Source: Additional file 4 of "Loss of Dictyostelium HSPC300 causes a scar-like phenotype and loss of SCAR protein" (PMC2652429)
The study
The authors disrupt the gene for HSPC300, the smallest of the five members of the SCAR/WAVE complex, which links signalling to Arp2/3-driven actin polymerisation, in the amoeba Dictyostelium discoideum. They compare these cells with wild type cells and with cells lacking SCAR itself.

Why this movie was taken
It is the scar null member of a set of three (wild type, scar null, hspc300 null). Vegetative cells are placed under a thin layer of agar with a gradient of folate, a chemoattractant. Single panel, phase contrast, no fluorescent marker. The caption gives one frame every 30 s, played at 10 frames per second; the Methods say every 10 s for the under-agar time-lapses, so the interval is uncertain. There are 40 frames. No clock, scale bar or arrow for the gradient is visible in the first and last frames, so the direction of the folate source is not known from them.

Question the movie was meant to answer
How do cells without SCAR look, what protrusions, if any, do they make, and how do they move in a folate gradient under agar?

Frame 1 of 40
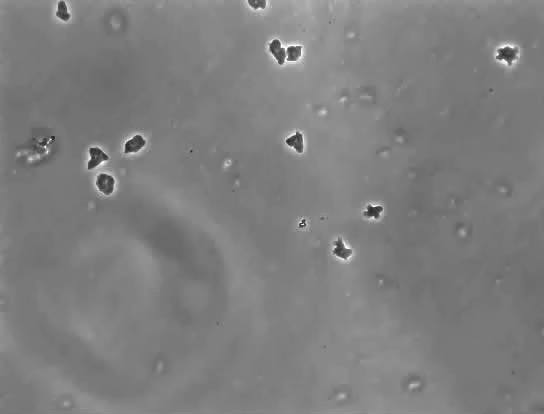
These are vegetative Dictyostelium amoebae, flattened between agar and the substrate, which sense folate, a cue that normally leads them to bacteria. In wild type cells, G-protein-coupled receptors detect folate and signalling biases where the cell pushes out. Active Rac switches on the SCAR/WAVE complex (SCAR, PIR121, Nap1, Abi and HSPC300), SCAR activates Arp2/3, and branched actin drives a pseudopod forward while myosin II helps pull in the rear. These cells lack SCAR itself, so the movie asks what protrusive machinery remains, perhaps WASP-driven actin or pressure-driven blebs, and whether it can carry a cell up the gradient.

At the start, the eleven or so cells are sparse and mostly separate, so most must move without help from neighbours. None shows a broad, smooth leading front. Some are compact and rounded, others are triangular with sharp corners, and a few are star-shaped with several short stubs pointing in different directions, which suggests that no single front dominates. The cells also share no obvious orientation that would reveal the folate source. A still image cannot tell whether a stub is extending or is an adhesion point left behind as the edge withdraws, and phase contrast does not show actin, so the coming frames must decide.

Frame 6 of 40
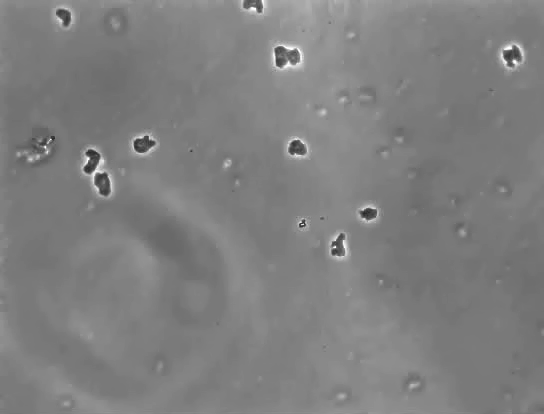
Without SCAR, these cells still remodel their edges and move a little, so some protrusive machinery remains. The cell just apart from the left-hand pair advances over a third of its length, first tapering to a point on its leading side, then rounding up with small knobs there, then pushing out a short new projection. It renews a narrow front rather than sustaining a broad one. The isolated triangular cell draws in its corners, and one star-shaped cell loses most of its stubs and becomes compact, so contraction and detachment also work, probably through myosin II.

WASP could be activating Arp2/3 in the new projections, or pressure could be inflating blebs. In later work, cells without SCAR move by a mixture of WASP-driven pseudopods and extra blebs (PMC5800805), so both may be present. Phase contrast at this frame interval cannot separate the two, and some knobs may be edge left behind between retracting regions.

The other cells shift by about a third of their length or less. Several lean away from the edge of the field that one cell straddles, but the lowest cell moves toward it, and five intervals are too few to call this a response to folate.

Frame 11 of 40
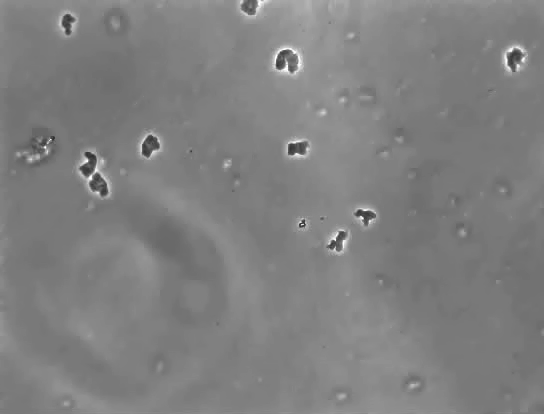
Without SCAR, several cells now pull themselves into lobes rather than building one advancing front. The rounded central cell stretches in place into two blunt lobes with a shallow waist, and the lowest cell becomes three-lobed. Its neighbour narrows, then puts out a stub from one side and becomes T-shaped. Probably the cortex contracts between adhesions or competing weak protrusions, so force is spent on shape more than travel. For the central cell, early cytokinesis is an alternative that later separation would test.

The cell beside the left-hand pair absorbs its projection within one interval, then slowly grows new corners and a notch while advancing roughly another third of its length. Its direction outlasts any single projection. The upper-left cell travels about two fifths of its length, with a knob at one end.

The upper contacting pair folds into an arch. One arm and the crown are dark and the other arm is paler, with an abrupt change between them, so this is probably two cells hooked together rather than one.

Since the start, most cells have edged away from the edge that one cell straddles, the upper-left cell most, while the lowest cell has moved the other way. The shifts are mostly under half a cell length, so a folate bias is only hinted at.

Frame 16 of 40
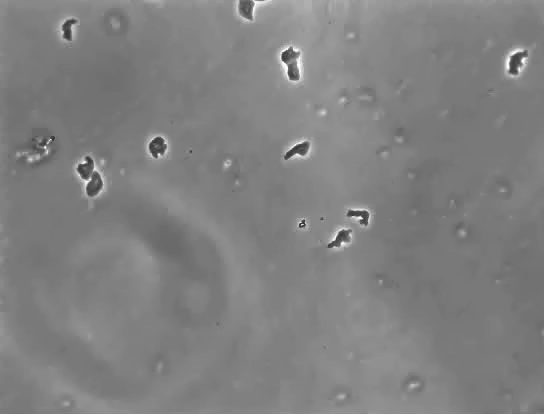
Without SCAR, some cells now resolve competing lobes into a single long axis, but elongation still yields little travel. The central cell loses its waist and, from about frame 14, draws out into a club with one narrow end while its middle stays nearly in place. It has not separated, which weakens the cytokinesis idea. The narrow end could be a new projection or a stretched adhesion.

The arch opens as one arm shortens and is withdrawn while the other lengthens, leaving a straight, waisted body. A pale seam crosses the waist, with one end dark and knobbed and the other smooth, so this is a pair of touching cells, each changing shape on its own.

Of the two lower cells, the T-shaped one extends a thin arm on one side and withdraws the opposite corner, becoming L-shaped. The cell beside the left-hand pair advances about another third of its length while pulling in its trailing corner, so rear retraction probably helps it move.

A shared tendency is emerging. Since the start, all but the lowest cell have shifted at least slightly away from the edge that one cell straddles, the upper-left cell by nearly its own length. Sideways movement differs from cell to cell, so this is a bias and not a common heading, and folate is only one possible cause.

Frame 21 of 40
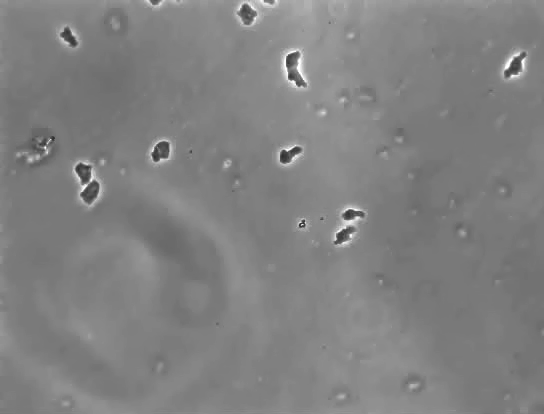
Without SCAR, cells can still push out a narrow projection and move their bulk into it. The central cell's thin end swells from about frame 19 while its formerly broad end narrows to a tail, so that thin end was probably a new front rather than a stretched adhesion. It still hasn't divided. The L-shaped cell does the same: its thin arm fills and its corner withdraws. Rear contraction probably drives cytoplasm forward, but blebbing and WASP-driven actin both remain possible. This moves the central cell about half the length of its compact body and the L-shaped cell about a third of its length, the central cell's largest step so far.

The cell beside the left-hand pair closes its notch, becoming angular with one remaining knob. The former arch bends, with the seam between its two cells still at the waist.

Most upper and left-hand cells again shift away from the edge, where at least two new cells now enter, while debris stays put, so this is not drift. That strengthens the hint of a shared bias. The two lower cells move differently, and without a known folate source it cannot be called chemotaxis.

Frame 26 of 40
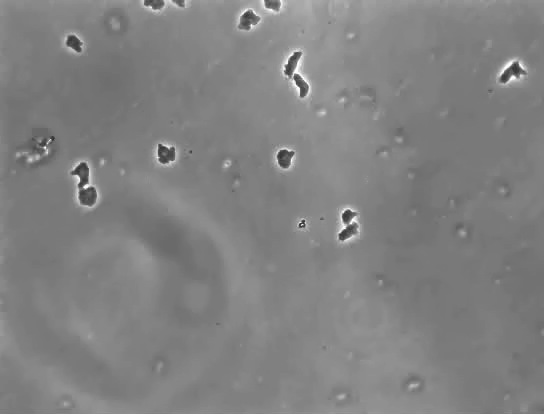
Without SCAR, these cells can still pull in their rear and break contact. The two cells of the former arch narrow where they touch until a gap opens at about frame 25, and they then move apart. A seam lay at this waist beforehand, so this is loss of contact rather than division. The central cell draws its tail into its body within about three intervals and becomes compact with one corner, probably through myosin II contraction. That supports the thin end having become the front.

New protrusions stay small and scattered. The cell beside the left-hand pair moves somewhat over a quarter of its length, yet ends with several knobs, and the right-hand cell grows a third arm. Neither builds a broad front.

The shared bias persists: most cells again shift away from the edge where others enter, while the lowest cell moves against it, closing on its neighbour. Folate could cause this, but so could dispersal from a crowded region beyond that edge.

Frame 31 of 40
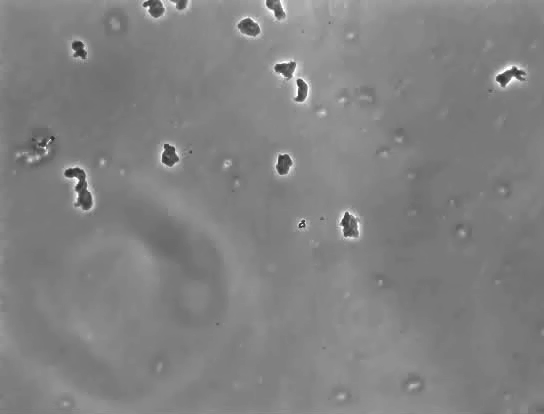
Without SCAR, a cell can still change direction by growing a projection from its side and giving up its old end. The upper cell of the former arch broadens on the flank away from its partner by about frame 28, then withdraws its far end and becomes triangular. Its partner stays a curved rod, and the gap between them persists. Contraction, probably by myosin II, would clear the old end; what drives the new one remains unknown.

The cell beside the left-hand pair absorbs its knobs by about frame 29, then makes another while barely travelling, so protrusion and progress remain poorly coupled. The upper-left cell pinches into two lobes; earlier waists reversed, so this need not be division. The two lower cells press together along one flank until only a faint seam shows between them, which indicates close contact but not fusion. The left-hand pair also overlaps, one cell reaching a narrow stalk onto the other.

Most cells shift up to about a third of their length away from the edge where others enter, including the isolated right-hand cell. That makes local crowding a weaker explanation and folate bias more plausible, though still unproven.

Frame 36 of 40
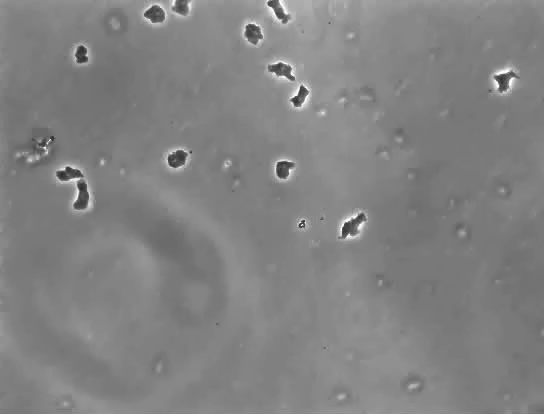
Without SCAR, the cell beside the left-hand pair again moves by making a side projection and giving up its old end. A blunt lobe bulges from its flank by about frame 32, the opposite tip is drawn in, and the cell rounds up about a third of its length farther on. Cytoplasm probably flows into the lobe as myosin II contracts the rest.

The central cell shows that protrusion need not steer: it grows a small hook from about frame 33, yet its body shifts roughly crosswise to it. Elsewhere, the isolated right-hand cell pulls in a forked arm, and the left-hand pair draws apart to a thin junction. The two lower cells are first parted by a cleft at one end (frames 32 to 34), which confirms they have not fused, then slide into one long shape with only an indistinct boundary.

The upper-left cell still has a notch at its waist and has not divided. Upper cells, the central cell and the right-hand cell continue away from the entry edge, whereas the left-hand and lower pairs do not clearly follow. The bias persists but is not universal, and WASP-driven actin and blebbing remain unresolved.

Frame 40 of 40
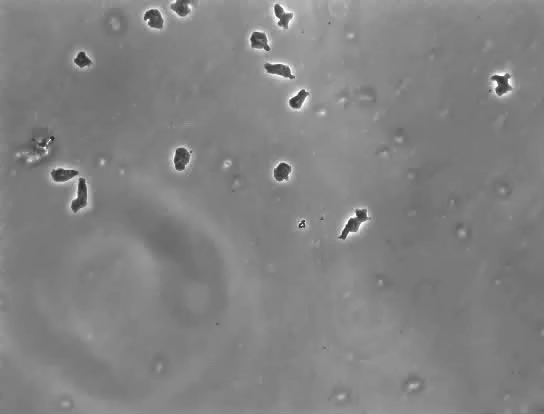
Without SCAR, these cells keep making small projections to the end, but only some become fronts. The upper cell nearest the former arch has drawn out a longer, club-like knob by about frame 38, and its body advances about half its length toward it. The central cell instead takes back its hook by frame 40 and rounds up. That hook probably failed to gain lasting adhesion or enough cytoplasm.

The upper-left cell loses its waist and becomes triangular, so the pinch was a shape change, not division. The left-hand pair's thin junction gives way by about frame 38 and a gap remains, while the lower pair stretches without a clear gap.

Several upper cells still shift away from the entry edge, but the lower and left-hand pairs do not. SCAR is therefore not essential for slow movement. Folate guidance is plausible: in the wild type and hspc300 null movies most cells also move away from the same edge of the field. It remains unproven, since the source is not marked and crowding beyond that edge could act in all three. WASP-driven actin and blebbing cannot be separated here.

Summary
Folate receptor signalling normally acts through Rac and SCAR/WAVE to activate Arp2/3, whose branched actin drives pseudopods. Without SCAR, these amoebae still change shape and crawl. They start compact, angular or star-shaped. By frame 11 several are lobed. Between frames 16 and 21 the central cell fills a narrow projection and tapers behind, then draws in that tail by frame 26. The former arch, two touching cells with a seam between them, separates at about frame 25, and its upper cell redirects from its flank by frame 31. By frame 40 the central cell has lost a hook and rounded up, and the left-hand pair has separated.

Over 39 intervals (19.5 min at 30 s, 6.5 min at 10 s), the upper-left cell travels nearly three cell lengths, the cell beside the left-hand pair nearly two and a half and the central cell about one and a half. Small protrusions, renewed and selectively filled, therefore suffice for slow travel, probably with myosin II retracting the rear.

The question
The movie answers this in large part. Scar null cells are compact, angular or lobed, and make small, blunt or narrow projections rather than a sustained broad front (frames 1, 11, 31, 40). Some projections become fronts (central cell, frames 16 to 21); others are withdrawn (its hook, frames 33 to 40). Wild type cells in the companion movie also make several narrow projections and rarely one smooth front, but they draw out longer arms and their outlines are longer and less round. If magnification and interval match, scar null cells move at roughly 70% of wild type speed. The hspc300 null cells are compact like these.

All but the lowest cell of those present at the start shift away from the edge where others enter, at least through frame 26. Wild type and hspc300 null cells mostly move away from the same edge, so the folate source probably lies opposite it. Dispersal from the crowd is not excluded, since no movie lacks folate. Later work found robust folate chemotaxis under agarose without SCAR, using WASP-dependent pseudopods and extra blebs (PMC5800805). Phase contrast cannot separate those two here.

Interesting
1. The cell beside the left-hand pair keeps much the same heading throughout, mostly crosswise to the shared bias, although its projections and knobs repeatedly turn over. Polarity may be stored in the rear or cortex rather than in any one protrusion or in the gradient. Moderate confidence, from one cell. Test: image myosin II and Ras or PIP3 reporters, with and without folate.

2. Cells form waists that relax without division (upper-left cell, frames 31 to 40; central cell, frames 11 to 16). Some wild type cells do this too, so it need not come from SCAR loss. Local cortical contraction or uneven adhesion might cause it. The reversal is clear; the cause is a guess. Test: image myosin II, actin and substrate contact, and inhibit contractility.

3. Touching cells stay together for long periods. The left-hand pair parts only by about frame 38 and both members are elongated at frame 40, while the lower pair meets, overlaps and stretches. Cell adhesion may resist weak traction and help polarise partners. Low confidence, with few pairs. Test: label membranes, disrupt adhesion and compare contact times with wild type.

